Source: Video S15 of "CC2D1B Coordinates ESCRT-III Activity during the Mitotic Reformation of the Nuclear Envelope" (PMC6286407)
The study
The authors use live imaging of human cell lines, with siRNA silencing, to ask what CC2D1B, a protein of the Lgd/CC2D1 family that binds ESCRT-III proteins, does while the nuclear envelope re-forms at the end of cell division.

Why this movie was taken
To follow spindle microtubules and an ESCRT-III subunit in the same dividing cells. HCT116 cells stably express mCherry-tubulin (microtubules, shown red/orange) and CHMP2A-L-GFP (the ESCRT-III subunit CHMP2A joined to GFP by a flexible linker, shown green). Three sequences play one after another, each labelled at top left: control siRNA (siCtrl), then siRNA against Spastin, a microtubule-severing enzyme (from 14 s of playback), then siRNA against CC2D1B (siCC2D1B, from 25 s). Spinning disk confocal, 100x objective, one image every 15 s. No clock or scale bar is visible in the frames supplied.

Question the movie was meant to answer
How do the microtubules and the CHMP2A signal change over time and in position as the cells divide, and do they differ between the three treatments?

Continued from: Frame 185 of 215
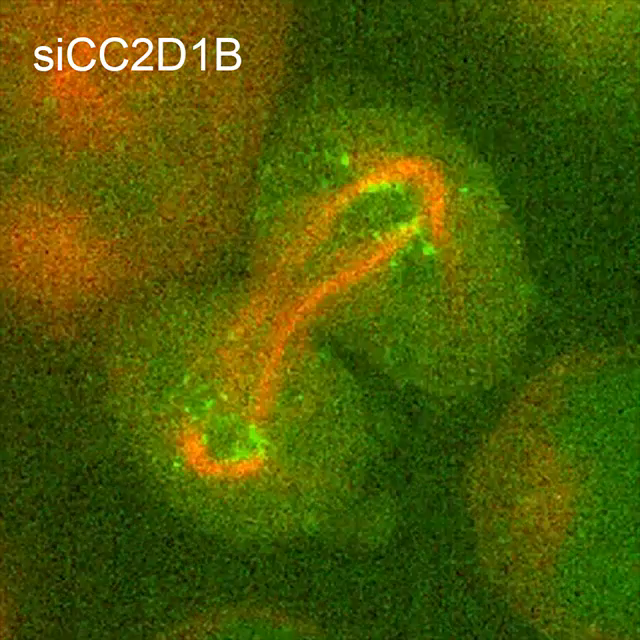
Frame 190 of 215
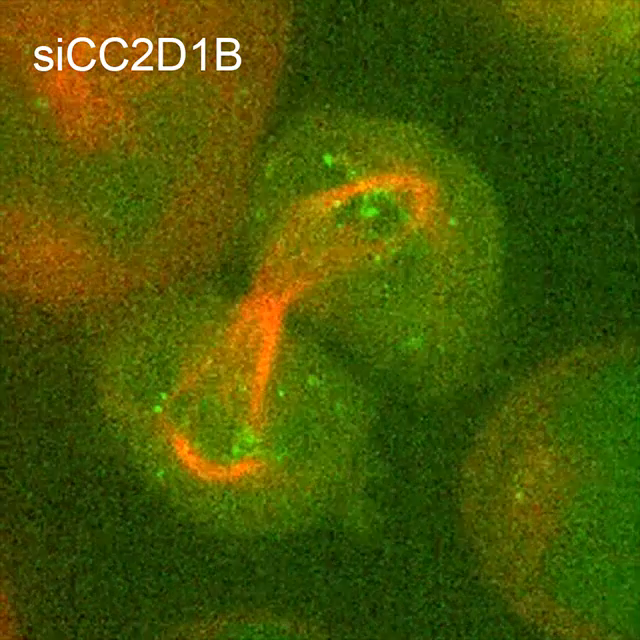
The CC2D1B-depleted cell is taking apart much of its CHMP2A assembly while the furrow cinches the spindle midzone, and its polar microtubules remain. In the upper daughter, the CHMP2A-L-GFP outline breaks up as the tubulin-poor oval narrows, and a bright focus appears inside it. This may be a last opening closing, or a tilted envelope surface entering the focal plane. The lower daughter loses most foci, keeping a cluster where the midzone bundle's tip nears the polar cup and a few puncta at the other edge.

The upper daughter's dense bundle linking the pole to the midzone fades from its polar end toward the furrow, so microtubule removal does proceed, through severing, depolymerisation or movement out of focus. The opposite flank remains connected, unlike in the control, where a gap had opened by this delay after recruitment. Both polar arrays persist as thinner, bright arcs, the lower one spreading wider; since control remnants were also bright this soon, their presence is not yet a delay.

Interpolar microtubules now converge in a dense waist without CHMP2A enrichment.

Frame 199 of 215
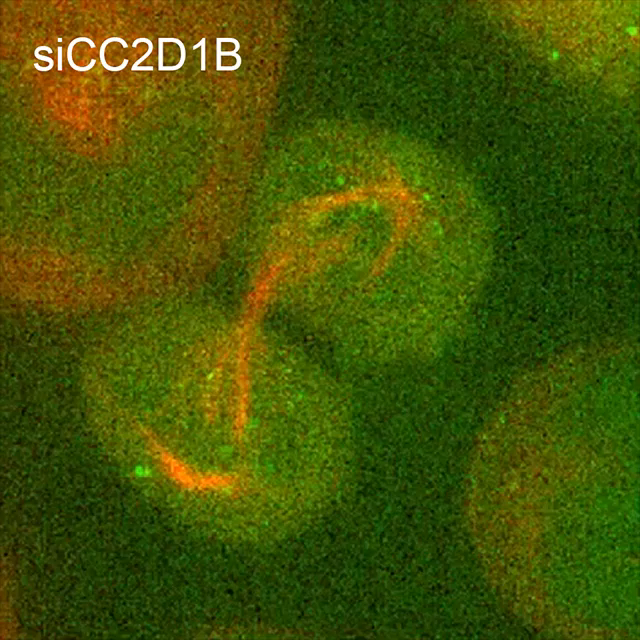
The CC2D1B-depleted cell has now lost most of its CHMP2A assembly while keeping much of its polar spindle. Its polar tubulin is now roughly half what it was when recruitment began, whereas the control had about a quarter left after the same delay, so clearance is starting to lag. In the upper daughter, the bright focus inside the oval fades to faint puncta along its rim; in the lower, the cluster at the midzone bundle's tip dims steadily. A bright punctum that appears late on the cytoplasmic side of the lower polar band is more likely an endosome than a sealing site.

Microtubules clear selectively. The lower daughter loses the thin flank bundles linking midzone to pole, yet its polar array stays bright and flattens from a cup into a band. The upper daughter remains connected along one flank, and a curved spur emerges from its pole along the other, through regrowth or movement into focus. Early CHMP2A assembly may therefore have been poorly coupled to severing, although slow depolymerisation remains possible.

The furrow compresses the interpolar bundles into a thinner, dimmer bridge, still without CHMP2A enrichment.

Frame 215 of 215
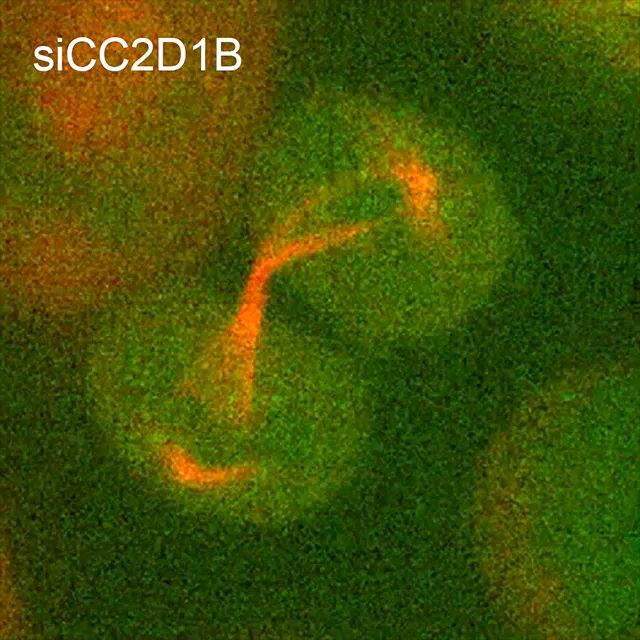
The CC2D1B-depleted daughters finish dispersing visible CHMP2A while their polar microtubules remain dense. A few CHMP2A-L-GFP foci flicker on around the upper daughter's tubulin-poor oval, one brightening at its midzone-facing end, before the signal becomes diffuse; a brighter punctum near the cortex is probably endosomal.

Disconnection of pole from midzone comes late. The upper daughter's spur shortens into a compact polar patch, while the opposite flank bundle stays continuous until near the end, then fades at its polar end after most CHMP2A has gone. Meanwhile a second bundle sharpens along the oval's other side and reaches toward the pole, through growth, bundling or a focus shift. The lower polar band shortens but stays bright, and the bridge thickens without CHMP2A enrichment.

About 12 minutes after recruitment began, the lower polar band still holds some two fifths of its starting tubulin, when control remnants were only traces. Losing CC2D1B thus appears to bring CHMP2A assembly forward, prolong it somewhat and leave microtubule clearance incomplete; Spastin loss also prolonged both, without clearly early recruitment. With one cell each, this supports uncoupling of CHMP2A recruitment from severing; it cannot show whether the envelope sealed.

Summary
After anaphase, each daughter must close its nuclear envelope around chromosomes still attached to spindle microtubules. ESCRT-III probably assembles at the remaining openings, helps seal them and recruits Spastin. Times assume one image per frame and count from each sequence's start, because anaphase onset is unmarked.

The control cell starts furrowing at about 2 min and recruits CHMP2A foci from about 5 min, when the waist is half its starting width. Foci peak at about 8 min and are mostly gone by 11 min; polar microtubules fade to faint patches by 16–17 min. The Spastin-depleted cell recruits foci at about 4 min, also at half width, and builds beaded outlines by 7–8 min. Half the signal is lost by 9 min, but a tail lasts to 15–17 min, when polar bands remain. The CC2D1B-depleted cell recruits CHMP2A at about 2.5 min, with its waist still over 90% of starting width. Foci peak at 6 min and are mostly gone by 11 min, but dense polar microtubules remain at 15 min. All three cells separate their poles and furrow, so the differences concern mainly envelope-associated events.

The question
The movie answers this partly. It clearly shows CHMP2A going from diffuse to local foci beside presumed chromatin and back, while spindle microtubules split into polar remnants and a midzone bundle (control, frames 13–79). In every cell polar microtubules outlast most of the foci, so the contrast lies in duration. From first foci to a fifth of peak signal takes about 5.5 min in the control, 11 min after Spastin loss and 8.5 min after CC2D1B loss. About 12 min after recruitment, polar tubulin is down to a few percent of its value at onset in the control, but nearer a fifth with Spastin loss (144–154) and two fifths in the lower daughter with CC2D1B loss (199–215). CC2D1B loss also brings recruitment forward relative to furrowing (165–168). This cell furrows slowly, which could exaggerate the shift, but foci appear within about 15 s of its first indentation, against 2–3 min in the others. A companion movie of an ESCRT-III subunit with labelled chromosomes repeats this early timing and places the foci on the chromatin. With one cell each and no chromatin or membrane marker here, the movie cannot establish effect size, sealing or severing.

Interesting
1. The Spastin-depleted daughters arrange CHMP2A as beaded rings around tubulin-poor spaces, with further foci alongside (118). These may trace the edge of a large envelope gap or separate chromatin lobes. The rings are clear, but their identity is uncertain. Imaging H2B, an ER marker and lamin in three dimensions would distinguish these.

2. The upper control daughter repeatedly shows weak CHMP2A puncta at the inner tip of its bridge microtubules after the main round has ended (52–64, 70–76, 80–85). Return to one place favours late sealing sites on the midzone-facing envelope, but endosomes are not excluded. My confidence is low to moderate. Co-imaging LEM2 or CHMP7 with an endosome marker would help.

3. A neighbouring interphase cell holds diffuse CHMP2A-L-GFP in its tubulin-poor nucleus, brighter than in its cytoplasm (168). A nuclear pool could supply subunits from inside the envelope, though the tag or overexpression may cause it. Its presence is fairly sure, its function a guess. Staining endogenous CHMP2A and photobleaching the nuclear pool would test this.

